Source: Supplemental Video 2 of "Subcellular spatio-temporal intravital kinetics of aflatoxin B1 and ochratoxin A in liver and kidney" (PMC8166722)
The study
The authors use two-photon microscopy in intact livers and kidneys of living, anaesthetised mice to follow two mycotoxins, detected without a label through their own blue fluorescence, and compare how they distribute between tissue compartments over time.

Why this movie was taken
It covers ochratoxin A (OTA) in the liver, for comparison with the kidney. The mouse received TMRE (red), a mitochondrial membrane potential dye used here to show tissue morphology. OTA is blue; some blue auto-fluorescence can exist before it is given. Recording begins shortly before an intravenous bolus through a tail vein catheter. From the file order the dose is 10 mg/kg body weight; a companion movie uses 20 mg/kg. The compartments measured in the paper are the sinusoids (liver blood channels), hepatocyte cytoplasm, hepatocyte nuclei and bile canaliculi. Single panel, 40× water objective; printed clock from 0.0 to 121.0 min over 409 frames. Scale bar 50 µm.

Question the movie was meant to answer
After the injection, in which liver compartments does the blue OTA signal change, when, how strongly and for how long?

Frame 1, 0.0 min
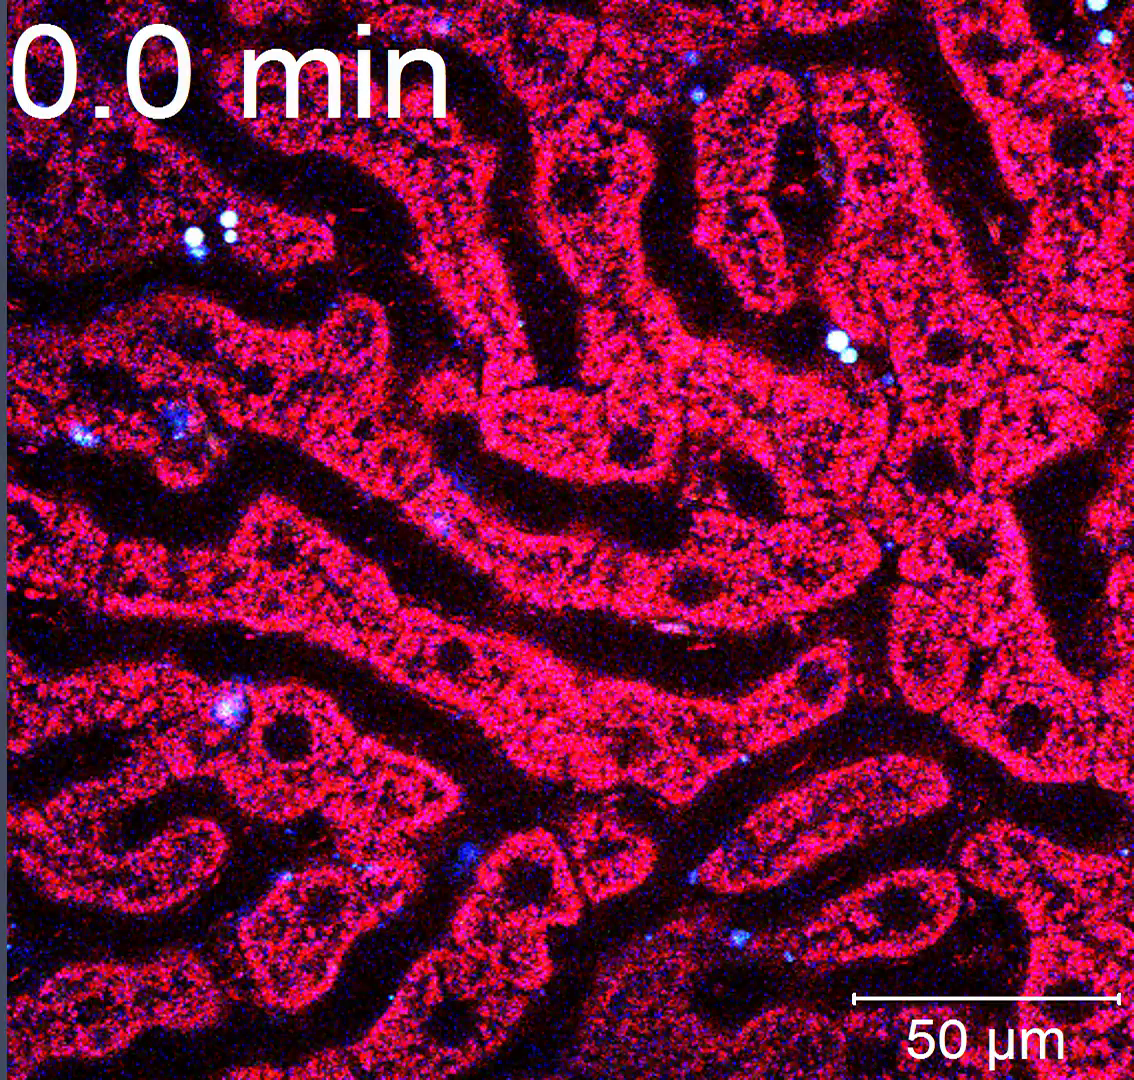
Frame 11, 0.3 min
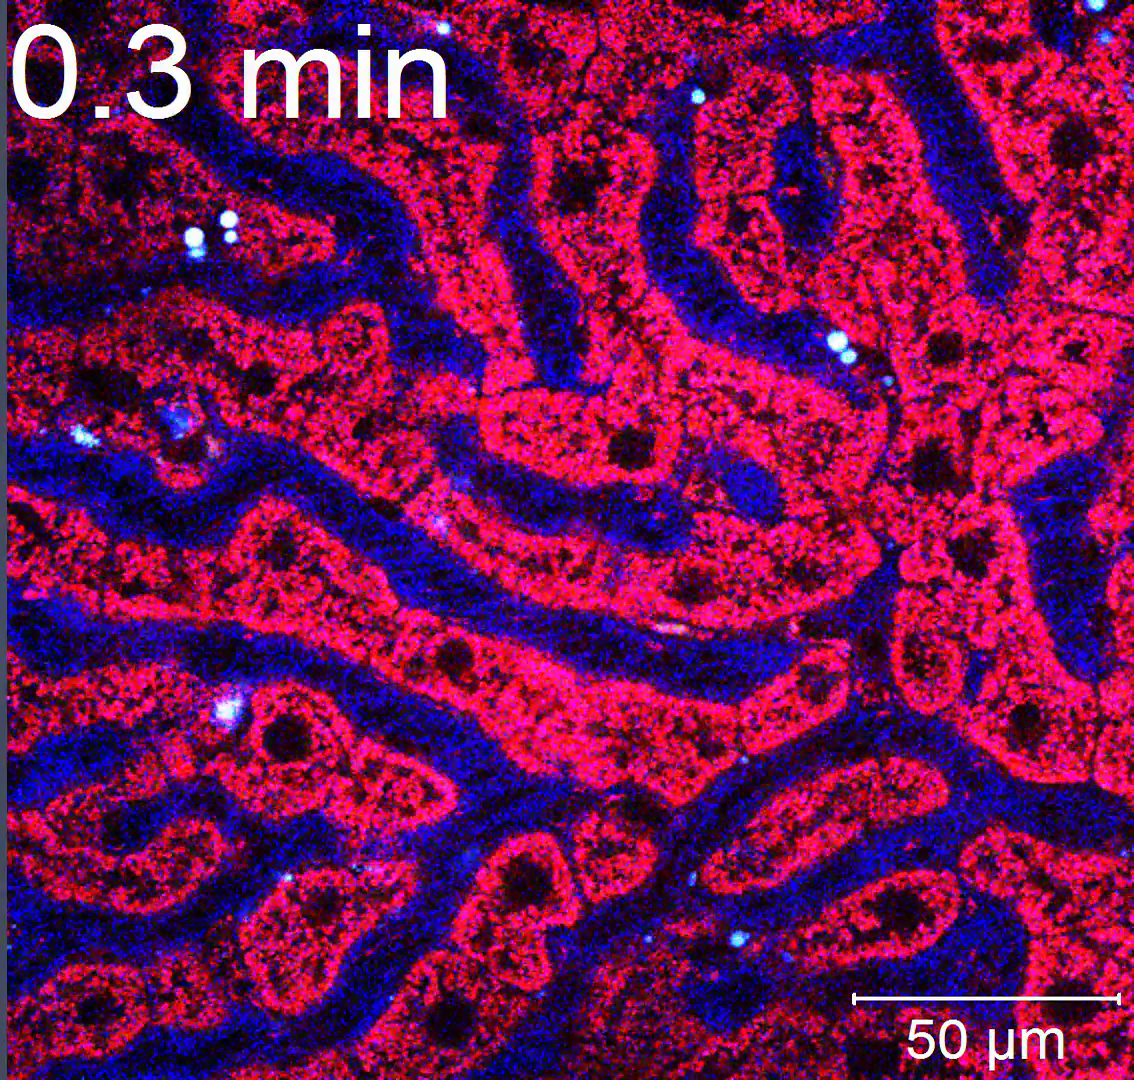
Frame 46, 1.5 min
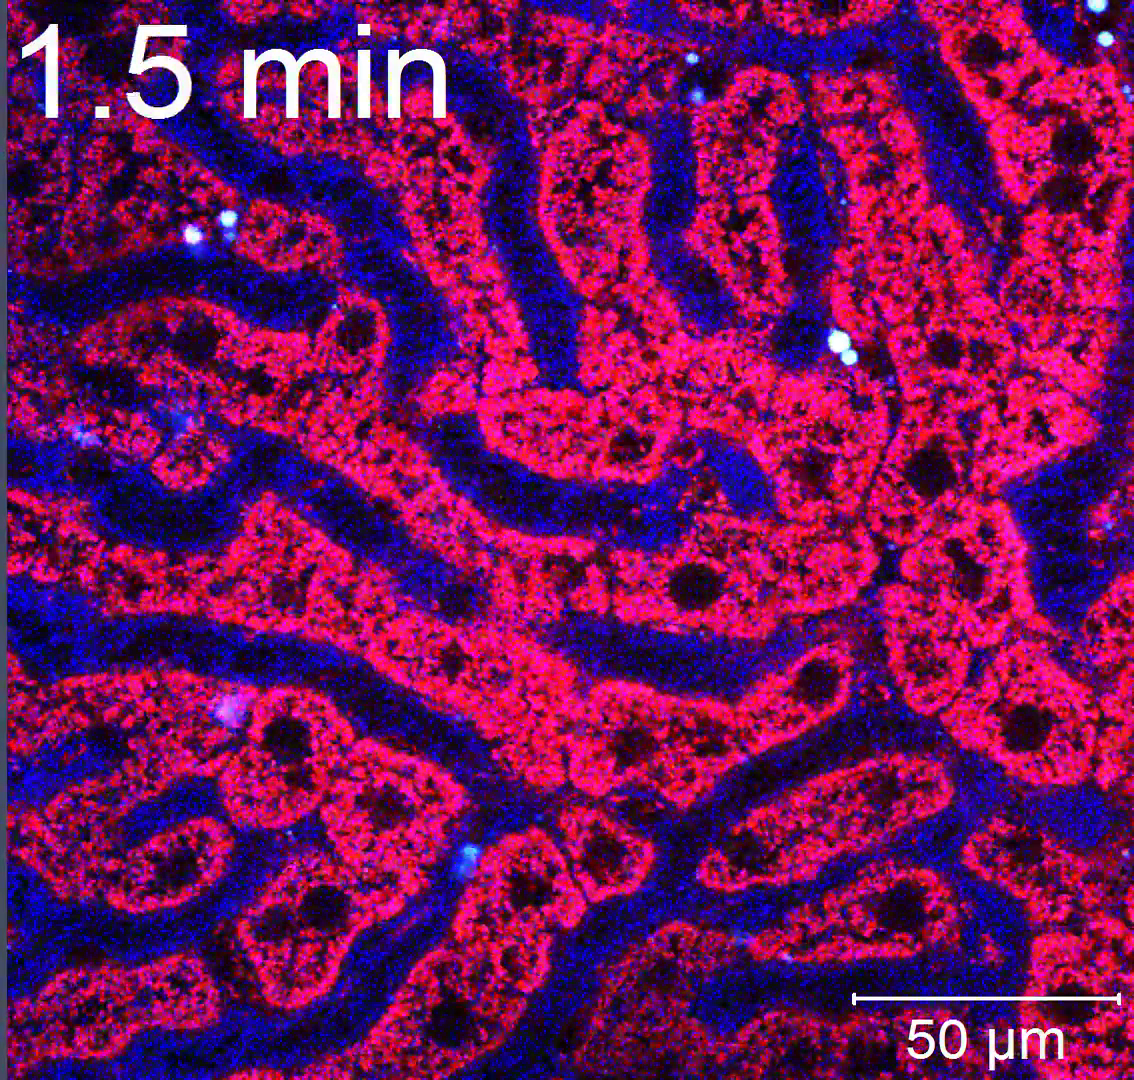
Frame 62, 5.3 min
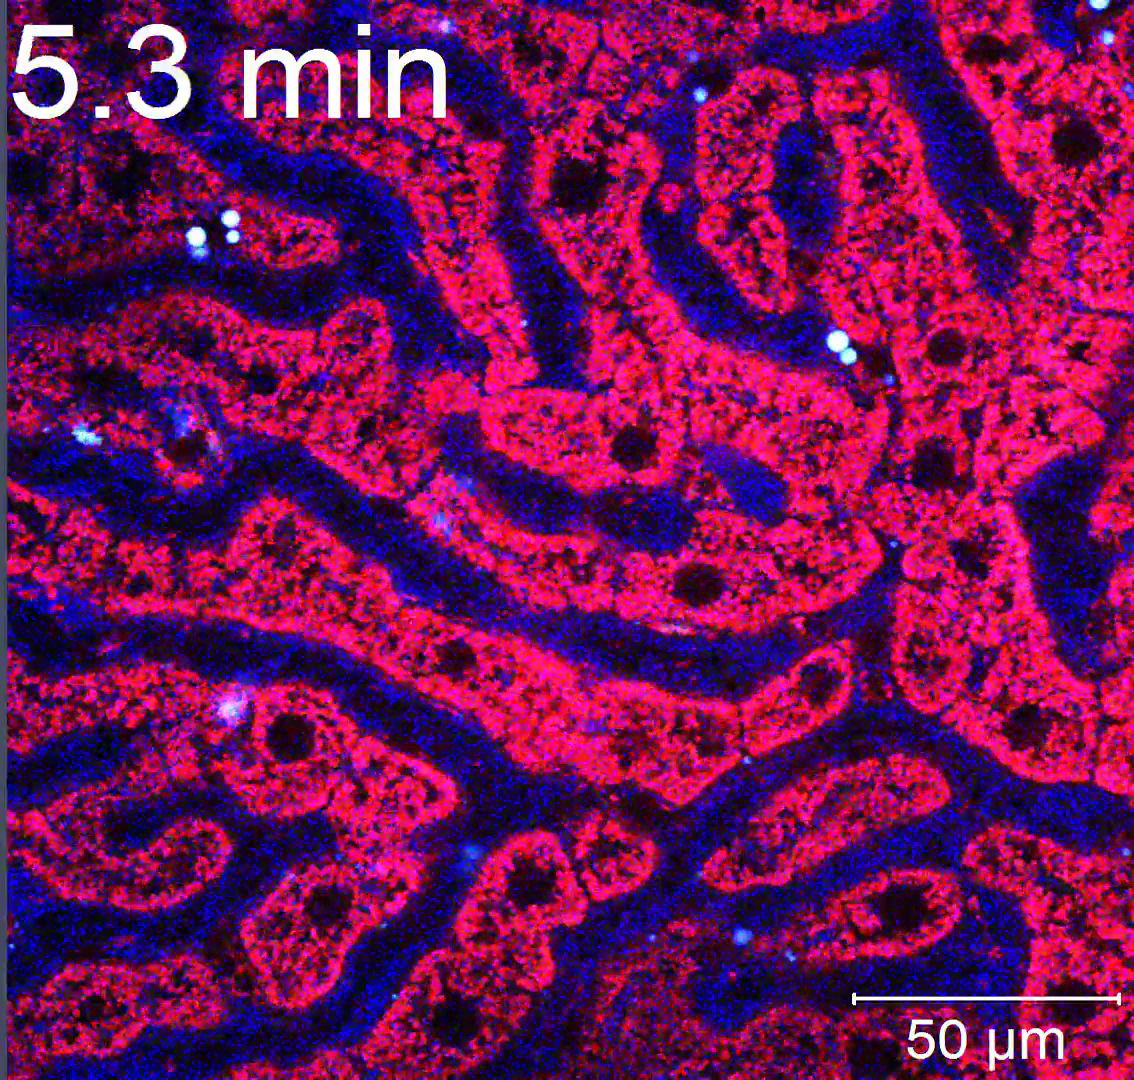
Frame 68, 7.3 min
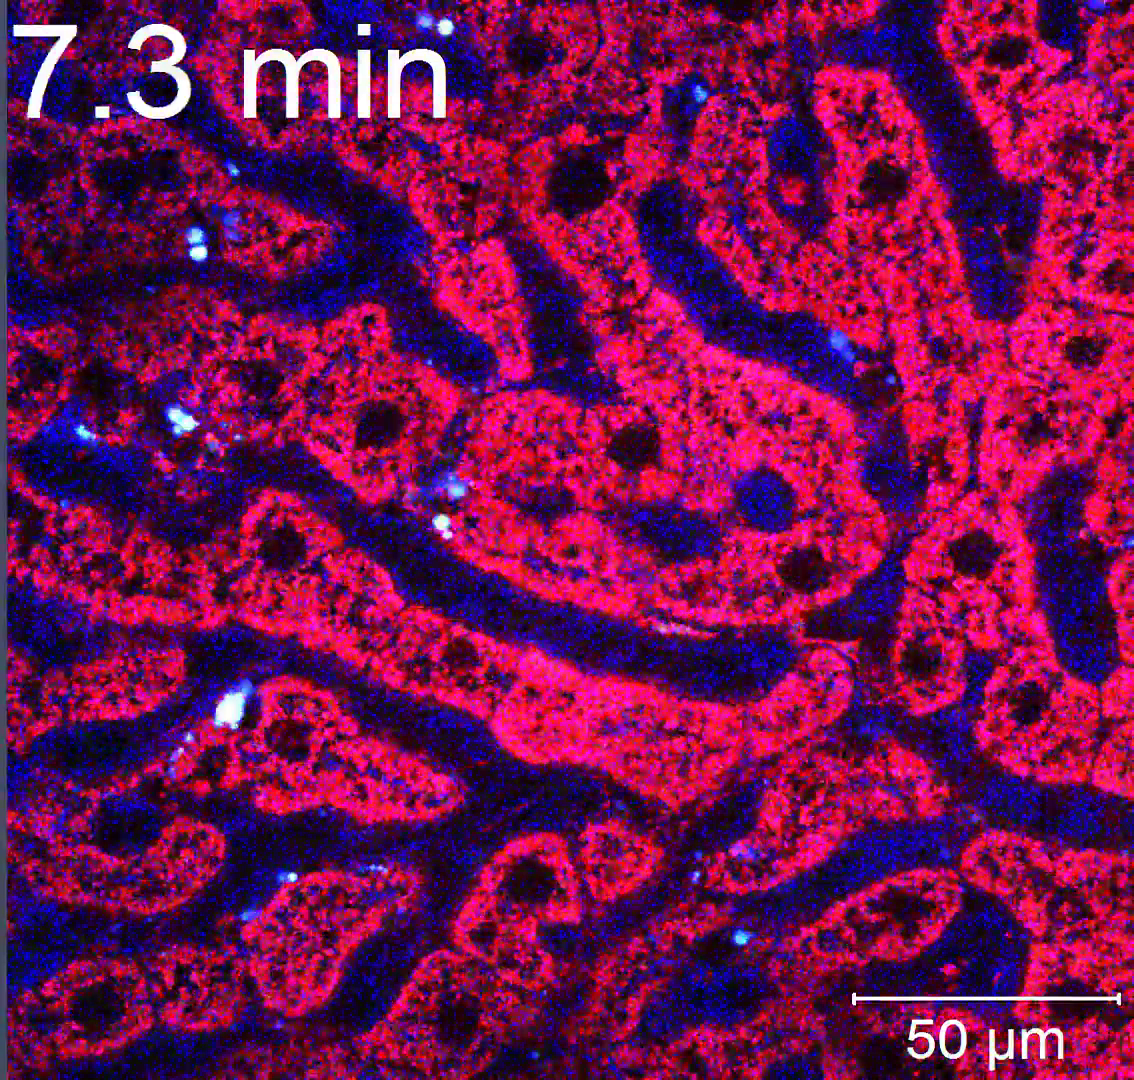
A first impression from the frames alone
A second, non-OTA emission builds steadily in hepatocyte cytoplasm while the OTA-channel gain fades. Seen: the cytoplasm changes spectral balance through the movie. By my notes the emission in the channel the background does not name reaches about 2.5 times its baseline by 121 min, with little gain in sinusoids or nuclei. It barely changed during the dense scanning of the first 1.5 min, so it follows elapsed time more than scan count. Established: oxidised flavins and lipofuscin-like material emit at longer wavelengths than NAD(P)H, and TMRE can spill between channels. Inference: an oxidation of the NAD(P)H/flavin pool would raise this emission and lower the autofluorescence in the OTA channel together. Part of the apparent loss of OTA from cytoplasm could then be a redox change. TMRE redistribution or photoproducts remain possible.

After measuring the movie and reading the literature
Liver cell mitochondria slowly turn green, whatever the toxin
In all three living mouse livers filmed with a red mitochondrial dye, two given one toxin and one given another, a green glow built up in the liver cells over two hours; its cause, either slow alteration of the dye or the cell's own fluorescence, was not tested, but it is not particular to one toxin.

What cannot be tested comes first: no movie shows a TMRE-stained liver without toxin, or a liver without TMRE. The rise is therefore seen, and its cause is inferred.

The first reader's colour change is real. In the green channel, which the paper does not use for OTA, hepatocyte cytoplasm climbs almost in a straight line from 18 to about 53 display units in 121 minutes, while red stays level and sinusoids and nuclei gain few units. A faint haze becomes a mitochondrial pattern.

Ochratoxin is not required. The rise appears in 3 of 3 independent liver recordings: two with OTA and one with aflatoxin. It is absent or slight in 2 of 2 kidneys, but those carry a genetic red marker, no TMRE, and one lasts only 22 minutes. An effect shared by both toxins is not excluded.

Does it follow time or light? In the main movie, time: the slope per frame is more than ten times smaller in dense scanning. The other two recordings are less clear. The high-dose movie has a smaller slope per frame when dense, but OTA blue rises then. In the aflatoxin movie dense and sparse slopes per frame are similar, which counts against me, although aflatoxin light and focus steps intrude and two dense stretches are flat.

Plain TMRE bleed-through is unlikely. Red objects in late sinusoids, probably blood cells, are less green than equally red hepatocyte pixels in 3 of 3 recordings: 8.9 against 26.9, 7.4 against 32.5, and, more weakly, 6.0 against 10.6. Part of that difference is already present early in the main movie, so it cannot by itself tell altered dye from native fluorescence.

The proposed redox exchange predicts blue falling as green rises. In the main movie blue settles by about 45 minutes and then stays flat while green continues; the paper's own 10 mg/kg trace is flat too. Flavin oxidation remains a strong rival.

I lean, at about 40%, to slow conversion of TMRE by hepatocytes to a blue-shifted rhodamine. Local gain tracks late red in all three recordings, but gain per unit of initial red is constant in only one, and no spectrum exists.

The paper's Fig. 3 and Fig. 4 plot only blue, and the passages read do not mention the change. The nearest opened work describes light-driven blue-shifting of dyes; searches found no liver case. Its main value is a caution for green-channel measurements in TMRE-stained liver.

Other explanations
1. Flavin oxidation or other endogenous mitochondrial fluorescence from anaesthesia, surgery or isoflurane: about 35%. For: hepatocyte-only, mitochondrial, present with both toxins, explains the dark blood cells equally well. Against: in the main movie blue does not fall as green rises; constant slope for 2 h without plateau is surprising for a redox shift. In file 3 and the AFB1 movie blue does fall, which toxin clearance explains but which does not exclude redox.
2. Light-made TMRE photoproduct: about 15%. For: photoblueing is documented (PMC11543600); AFB1 dense and sparse slopes per frame are similar. Against: main movie dense slope more than 10x too small; AFB1 before the bolus nearly flat over dense frames 9-33 (9.2 to 9.3) and again over frames 745-793 (26.9 to 26.1).
3. TMRE bleed-through, gain or focus: about 4%. Against: flat red, unchanged noise, dark sinusoids, a check.
4. OTA, its metabolite or photoproduct: about 3%. Against: AFB1 liver also rises; OTA kidney does not, though the paper reports about tenfold more OTA signal in distal tubule cells.
5. Lipofuscin growth: about 3%. Against: pattern follows mitochondria; bright granules are present from frame 1.

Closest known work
Nearest opened: PMC11543600 (selected passages), photoblueing of dyes, including photooxidative N-dealkylation. Same: dye emission shifts to the blue. Different: light-driven, in confocal/STED; here, in the main movie, the rise follows time rather than scans. What is left as new is only the slow green rise in TMRE-stained liver in vivo; its chemistry is untested. PMC5316407 (opened, selected passages): same group's method, TMRE (576 nm) and rhodamine 123 (528 nm) as separate mitochondrial dyes; no drift described in those passages. PMC8166722 (opened): source paper, green change not reported in what was read. PMC10733979 (abstract only): NADH/FAD redox imaging, the frame for the flavin rival. PMC3587568 (abstract only): TMRM fluctuations in neurons, no red-to-green shift. Searches 25, 26, 29-31, 34, 35, 39 gave no report of TMRE/TMRM turning green in hepatocytes in vivo, but they cover only titles and abstracts of open papers.

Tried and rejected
Display or gain change: red, sinusoid and noise levels steady. Scan-driven build-up: rejected in the main movie only; the other two are confounded or ambiguous. First search for non-hepatocyte red objects caught hepatocyte fragments: green equal to matched hepatocytes in the main movie (24.8 v 25.9) and higher in AFB1 (10.6 v 8.7), so discarded. A second version gave no output; the stricter third is used. AFB1 after about frame 700 not used for the size of the rise: second bolus, steps in green with steps in red, then CLF. Inverse blue/green coupling: not found in the main movie over time, and across areas green gain correlates positively with blue change (r=0.58, 0.32, 0.56), which shading may cause.

